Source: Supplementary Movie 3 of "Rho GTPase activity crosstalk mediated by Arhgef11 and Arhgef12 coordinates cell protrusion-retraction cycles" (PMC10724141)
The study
The authors combine rapid activation of Rho GTPases (Rac, Rho, Cdc42) with activity sensors in living mammalian cells, to ask how these GTPases influence each other and how their activity relates to changes in cell shape.

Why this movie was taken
It records Rac activity in spontaneously migrating A431 cells (human, adherent), with no activation of a GTPase by the experimenters. Green is the Rac activity sensor mCherry-3xp67phoxGBD, which binds active Rac (Rac1, 2 and 3) and moves to the plasma membrane where Rac is active. Magenta is cytosolic mCitrine, a cell volume marker used to show the cell attachment area; overlap looks white. Imaging is TIRF, so only the part of the cell close to the glass is seen. Single merged panel. Stated rate is 6 frames per min; the printed clock (min:s) runs from 00:00 to 29:50. The file holds 152 frames, fewer than that rate predicts, so trust the clock. No scale bar is visible.

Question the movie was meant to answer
Where and when does the Rac sensor signal change in the cell, and how does this relate to movements of the cell edge?

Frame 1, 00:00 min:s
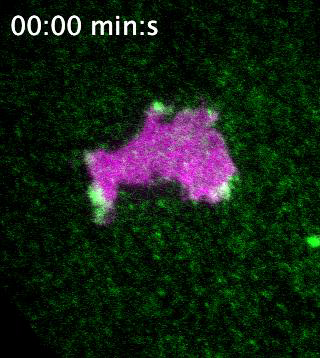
This A431 cell, from a human epidermoid carcinoma line, is crawling without experimental stimulation, so any Rac activity comes from its own signalling. In other migrating cells, GEFs load Rac with GTP at the membrane, and active Rac drives the WAVE complex and Arp2/3 to build branched actin that pushes the edge outward; GAPs switch it off, and Rho-driven myosin contraction often opposes it. Here the p67phox-based sensor leaves the cytosol to bind active Rac at the plasma membrane, while mCitrine fills the cytoplasm and reports where the cell lies close to the glass. The movie can therefore test whether Rac activity rises before, with or after edge advance, and whether it falls when an edge retracts.

At the start, the cell has no single dominant front. Its attached area is irregular, with several projections separated by concave edges, and Rac activity is concentrated in separate patches at their outer margins: strongest along the outer side and tip of the long projection, with others at the opposite lower corner and on the upper projections. The central area and concave edges carry little sensor. Because the sensor exceeds the volume marker in these patches, thickness alone is unlikely to explain them. Probably these are competing protrusion sites, but one frame cannot show which are advancing.

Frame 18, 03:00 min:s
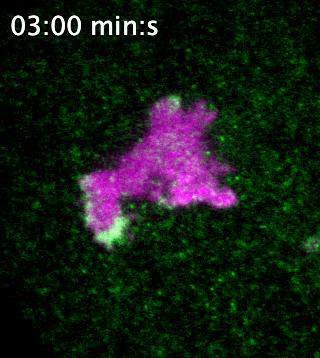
The cell is strengthening one of its competing protrusion sites while losing ground elsewhere. Rac activity in the long projection moves from its outer side to its end by 00:30, spreads into a rim around the advancing tip by about 02:00, then shifts toward the inner corner as the projection lengthens and widens. Local Rac activation probably keeps branched actin growing there, and its movement along the margin could steer the projection. At 00:30, a faint strip of cytoplasm extends beyond the patch, so maximal Rac activity does not always coincide with the outermost contact.

The upper projection also advances slightly, keeping a weaker patch. In contrast, the flank opposite the long projection, with little sensor, retracts into a concavity from about 01:20. The lower corner beside it loses most of its sensor by 02:30, yet stays extended and rich in mCitrine: losing Rac activity does not immediately pull an edge back, perhaps because adhesions hold it. Myosin contraction may drive the retraction, but it is not reported here.

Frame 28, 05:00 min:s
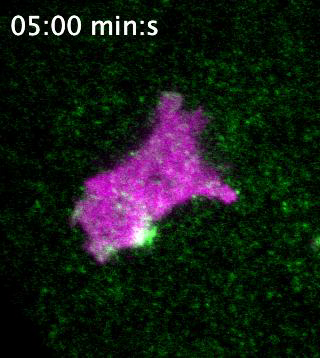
The cell is turning its long projection into a broad lobe by filling the bay between it and the cell body, with Rac activity leading the fill. While the projection's inner-corner patch pushes toward the body, a second Rac patch appears by 03:20 on the facing edge, where mCitrine is still sparse. The two zones join by about 04:30. mCitrine then fills the gap as the sensor fades there, leaving its maximum at the newly advanced corner by 05:00, partly beyond the volume marker. A third patch is bright on the projection's outer flank from 03:20 to 04:00, and that side also moves outward, so the lobe widens in both directions. Probably Rac-driven actin first extends a thin sheet, which cytoplasm then thickens while Rac is switched off behind it; membrane settling onto the glass could contribute to this order.

The order is not universal: at 04:00 a small extension at the old tip is rich in mCitrine but poor in sensor, which becomes evident there only by 04:30. Elsewhere, the upper projection narrows, and the sensor-poor corner opposite the lobe tapers as its flanks withdraw but its tip holds, consistent with persistent adhesion.

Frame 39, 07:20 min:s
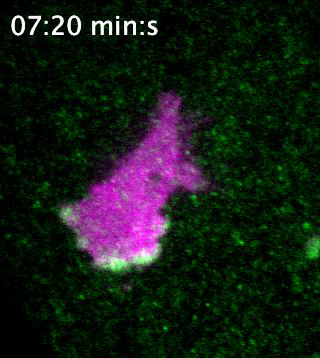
The cell is settling its competition between protrusion sites: Rac activity is gathering into a broad front on the lobe while the opposite side gives way. From the inner corner, the sensor spreads along the lobe's end by 05:30, then breaks into two strong patches by 06:00, both partly ahead of mCitrine. The edge advances and mCitrine fills in behind, merging the patches into a nearly continuous, scalloped rim by 07:20. The lobe's outer corner also extends with a smaller patch. This supports Rac-driven sheet extension followed by cytoplasmic filling.

The sensor-poor corner opposite holds until about 06:30, then shortens, roughly four minutes after losing its Rac signal. That delay fits adhesions releasing under tension, probably myosin-generated. The neighbouring upper spur also loses close contact.

A sensor patch inside the lobe at 05:30 fades by about 06:00, with no edge nearby: Rac activation need not produce protrusion. It may be a ventral actin or membrane-remodelling event, but its cause is unresolved.

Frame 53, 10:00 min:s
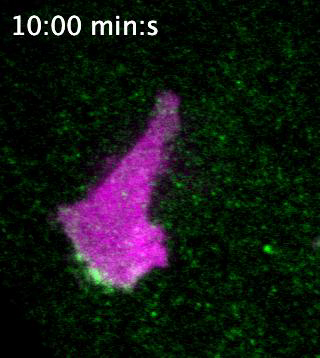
The cell is now polarised, with the lobe as its front and the upper projection as a narrow tail, and its Rac activity is moving from the lobe's inner side to its outer side. At 07:40 the sensor still lines the end and inner corner. The end advances with a strong patch partly beyond mCitrine, while patches along the outer flank merge by 08:40 as its notches fill. The inner corner loses its sensor by about 09:00 but stays extended and rich in mCitrine, again showing that Rac loss does not itself cause retraction.

Rac activity also comes in bursts: the rim is weak at 09:40, then a strong patch returns on the lower outer flank by 10:00, probably through renewed local GEF activity. This could turn the front, though the edge there has barely moved yet.

The opposite spur separates from the main contact by 07:40 and disappears by about 09:00, and both sensor-poor flanks draw in. The tail tip holds, probably anchored by adhesions.

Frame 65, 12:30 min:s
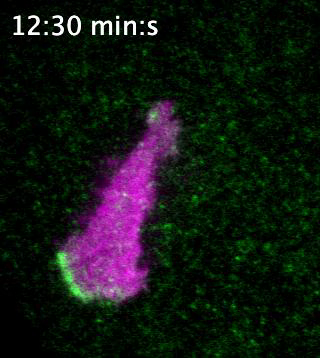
The cell is turning its front toward the outer side of the lobe, supporting the earlier idea that the Rac burst at 10:00 would precede steering. The burst grows into a strong band along the lower outer corner by 10:20, and by 10:30–10:50 a faint extension, with some sensor and little mCitrine, lies just beyond it, probably a thin sheet or ruffle touching the glass. It mostly fades by 11:20, so strong Rac activity beside an extension does not guarantee that it lasts. A stronger patch occupies this corner by 11:40, the outer flank moves outward, and mCitrine fills in behind.

The Rac patch then thins into a narrow arc along the outer flank, while the lobe's end loses most of its sensor by 12:30, perhaps through GAP activity or GEF relocation.

The inner corner collapses mainly after 12:00, about three minutes after losing Rac, and the old outer spike also withdraws, fitting delayed adhesion release. The tail shortens slightly while its inner side bulges from about 10:50 under weak, diffuse sensor; a small sensor spot at its tip has produced no clear advance.

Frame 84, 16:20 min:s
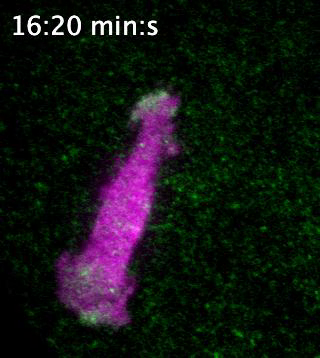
The cell is losing its single front: strong Rac activity dies down on the lobe and rises at the former tail, making the cell bipolar. The outer arc breaks into two patches by 13:00, thins to a weak rim by 13:40 and is almost gone by 14:30. The upper part of that flank then stops, but the lower flank and the lobe's end, which keeps a smaller patch, go on advancing about as fast as while the arc was bright. This advance therefore does not need the strongest Rac signal; weak residual activity, or actin already assembled, may be enough. Strong signalling has probably moved rather than stopped, perhaps through competition for shared GEFs or actin regulators, though these are not reported here.

The tail's sensor spot, which earlier had produced no advance, brightens by 12:40. Rac activity then appears on the tip and flank by 13:40; the flank grows a spur, and the tip spreads into a small sensor-rimmed fan by 15:40. The spur loses most of its sensor around 15:00 but shortens clearly only by 16:20, again a delayed retraction. Meanwhile the body narrows between the ends, probably under tension. Weak sensor inside the lobe from 15:40 may be ventral Rac activity.

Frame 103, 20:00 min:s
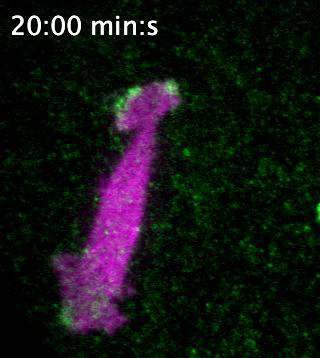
The cell is building a second true front at its former tail while the old one stalls, strengthening its bipolar state. The fan's Rac rim brightens by 16:50, then resolves by 17:30 into two patches, at the tip and the body-facing corner, both intense by 18:00. mCitrine fills the notch between them by 18:50 while new Rac activity lines that margin. By 19:30 sensor lies partly beyond mCitrine on the widening side, and by 20:00 the body-facing corner has filled and its sensor has dimmed. This again fits sheet extension followed by cytoplasmic filling, with Rac activity moving along the edge.

Behind the fan, the neck narrows and the spur disappears by 17:30, probably under tension between the two ends. The old lobe loses its end patch by 16:50, keeps advancing at its earlier pace until about 17:40, then stands still to 20:00. Advance there outlasts strong Rac signal by about a minute but not indefinitely. Its upper outer corner persists as the flank below hollows, consistent with adhesion, and a weak Rac patch returns to the lower outer corner by 19:30. Sensor also shifts about inside the lobe, and continues to do so while the end is stationary.

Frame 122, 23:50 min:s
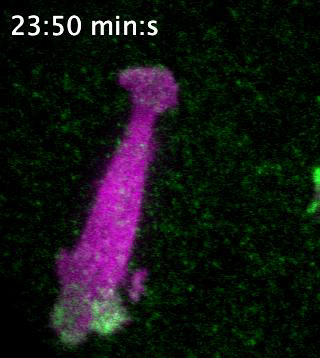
The cell is swinging Rac activity back to the old lobe while its second front stalls. In the former tail, the rim patches brighten briefly at 20:20 and weaken by 20:40, activity shifts to the tip by 21:00, then flares along the outer end at 22:00. That end advances until about 22:30, then slows to a creep as the sensor fades. The body-facing corner, already losing sensor, withdraws between 22:00 and 22:40, another delayed retraction.

The lobe's outer patch strengthens from 21:00 to 22:00, and its end, still since about 17:40, begins to advance again. Sensor inside the lobe flares as a band at 21:00, becomes patchy by 22:40 and is intense across the inner corner by 23:50, but that margin has barely advanced. This could be ventral Rac activity or a new front beginning. The alternation suggests the two ends compete for limited activators, or fire independent bursts.

Beside the lobe, a sensor-poor contact patch enlarges, linked to the main footprint only by dim mCitrine and probably joined above the TIRF plane. Its spread shows that contact can grow without strong local Rac signal.

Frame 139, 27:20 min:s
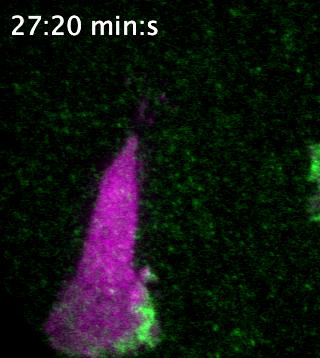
The cell is ending its bipolar contest: the old lobe becomes a broad front and the opposite end lets go. The Rac signal inside the lobe's inner corner proves to be the start of a front. It spreads along the end by 24:30, concentrates at the corner into an intense wedge by 25:00–25:40, and the margin advances. By 26:00 mCitrine fills the rear of the wedge, leaving Rac activity in a rim. This dims by 26:40, then forms a bright arc along the inner flank by 27:20, as the lobe's end starts to leave the imaged field. The outer corner also spreads with little sensor, so strong Rac signal is not needed there.

The opposite head, low in Rac activity since about 22:40, shrinks slowly as its neck thins, and its outer end withdraws from about 25:40. It then loses close contact abruptly, within 20 s between 27:00 and 27:20, leaving faint remnants, possibly retraction fibres. Its delayed, sudden loss suggests adhesions failing under tension, perhaps increased by the advancing front.

The side contact joins the lobe by 24:30, supporting a connection above the TIRF plane, then shrinks to a small spur.

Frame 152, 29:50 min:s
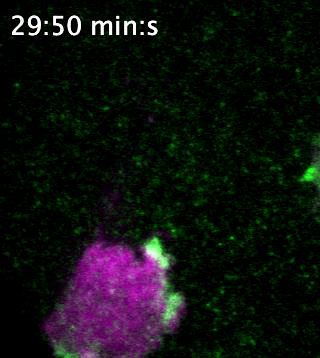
The cell hauls in its sensor-poor tail while Rac activity builds a new protrusive side along the lobe's inner flank. The lobe's end now extends out of the imaged field, so the compact footprint seen here is only part of the contact area. The tail shortens and frays on its inner side by 28:30, leaving a thin strand that fades between 29:00 and 29:50. This fits adhesions failing piecemeal under tension, probably from myosin.

The small side spur, which seemed to be dying, is instead revived: its sensor brightens by 27:40, it lengthens toward the former tail by 28:30, and its Rac signal forms a line along its outer margin before concentrating intensely at its tip by 29:50. At 28:00 some mCitrine lies beyond the sensor, so maximal Rac activity again need not mark the outermost contact. Below it, a second Rac patch travels outward with the advancing flank, and mCitrine fills in behind both. A third patch appears on the lobe by 28:30, where it is cut off by the edge of view, so its margin cannot be followed.

Across the movie, fast-advancing edges are nearly always rich in Rac signal, which on average peaks about half a minute after the fastest advance; slower advance can occur with little sensor, and several edges retracted minutes after losing theirs.

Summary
This A431 cell moves without imposed stimulation by switching Rac on in short-lived patches along its margin. In other cells, active Rac drives WAVE and Arp2/3 to build branched actin; that is probably the force here, but actin is not shown. The cell began with several Rac-rich projections (00:00). One widened into a lobe that became the front by 07:20, while the opposite corner gave way. Rac activity then moved to the lobe's outer flank, forming an arc by 12:30 that faded by about 14:30; the lobe's end kept advancing until about 17:40, then stood still for about three minutes. Meanwhile the former tail gained Rac activity and spread into a second front, making the cell bipolar until about 22:40. Rac activity returned strongly to the lobe by 23:50, and the opposite head lost close contact within 20 s, by 27:20. By 29:50 the tail was gone and new Rac patches lined the lobe's inner flank, but the lobe's end had left the field. Retraction was probably driven by myosin pulling against adhesions; in a separate A431 recording from this study, Rho sensor is stronger at retracting than at advancing edges.

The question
The movie answers this partly. Where: Rac activity concentrates at protruding margins and is sparse at retracting ones. Nearly 90% of fast-advancing edge carries above-median sensor, against about a third of fast-retracting edge. When: on newly covered glass, sensor and mCitrine rise together; sensor peaks about 40 s after contact and falls back over the next two minutes, while mCitrine stays. Rac signal tracks edge speed best about half a minute later (10–80 s in different parts of the movie). Sensor-rich, mCitrine-poor sheets occur (03:20, 05:00, 25:00), but which marker comes first depends on the detection threshold, so a general Rac lead is not shown. Other cells differ: in HT1080 cells Rac peaks before protrusion starts [PMC8942371]; in fibroblasts it rises immediately with protrusion and persists during stalling [PMC4766498]. The coupling is loose: the lobe's end advanced about as fast after the 12:30 arc faded. One cell and a TIRF view of contact only leave causality open.

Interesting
First, edges outlast their Rac activity: the inner corner lost sensor by about 09:00 but collapsed mainly after 12:00. Adhesions may set this delay. I am fairly sure of the delay in several edges, unsure of the cause. Imaging paxillin and a Rho sensor, with and without myosin inhibition, would test it.

Second, strong Rac activity alternated between the lobe and former tail (12:30–24:30), with some overlap. The ends may compete for limited GEFs or through membrane tension, a long-range inhibitor of new fronts in neutrophils [PMC4900667], or may fire independently; with so few switches, confidence is low. Cross-correlating the ends in many cells, then locally activating Rac at one end and measuring the other, would distinguish these.

Third, Rac signal appeared inside the footprint. The 05:30 patch faded without nearby protrusion, whereas the 23:50 signal, where mCitrine was weak, preceded a front. These could be ventral actin structures or thin, newly settled membrane; fibroblasts have a second Rac pool away from the edge during retraction [PMC4766498]. The signals are clear; their identity is uncertain. Adding actin and membrane markers, with imaging above the TIRF plane, would help.

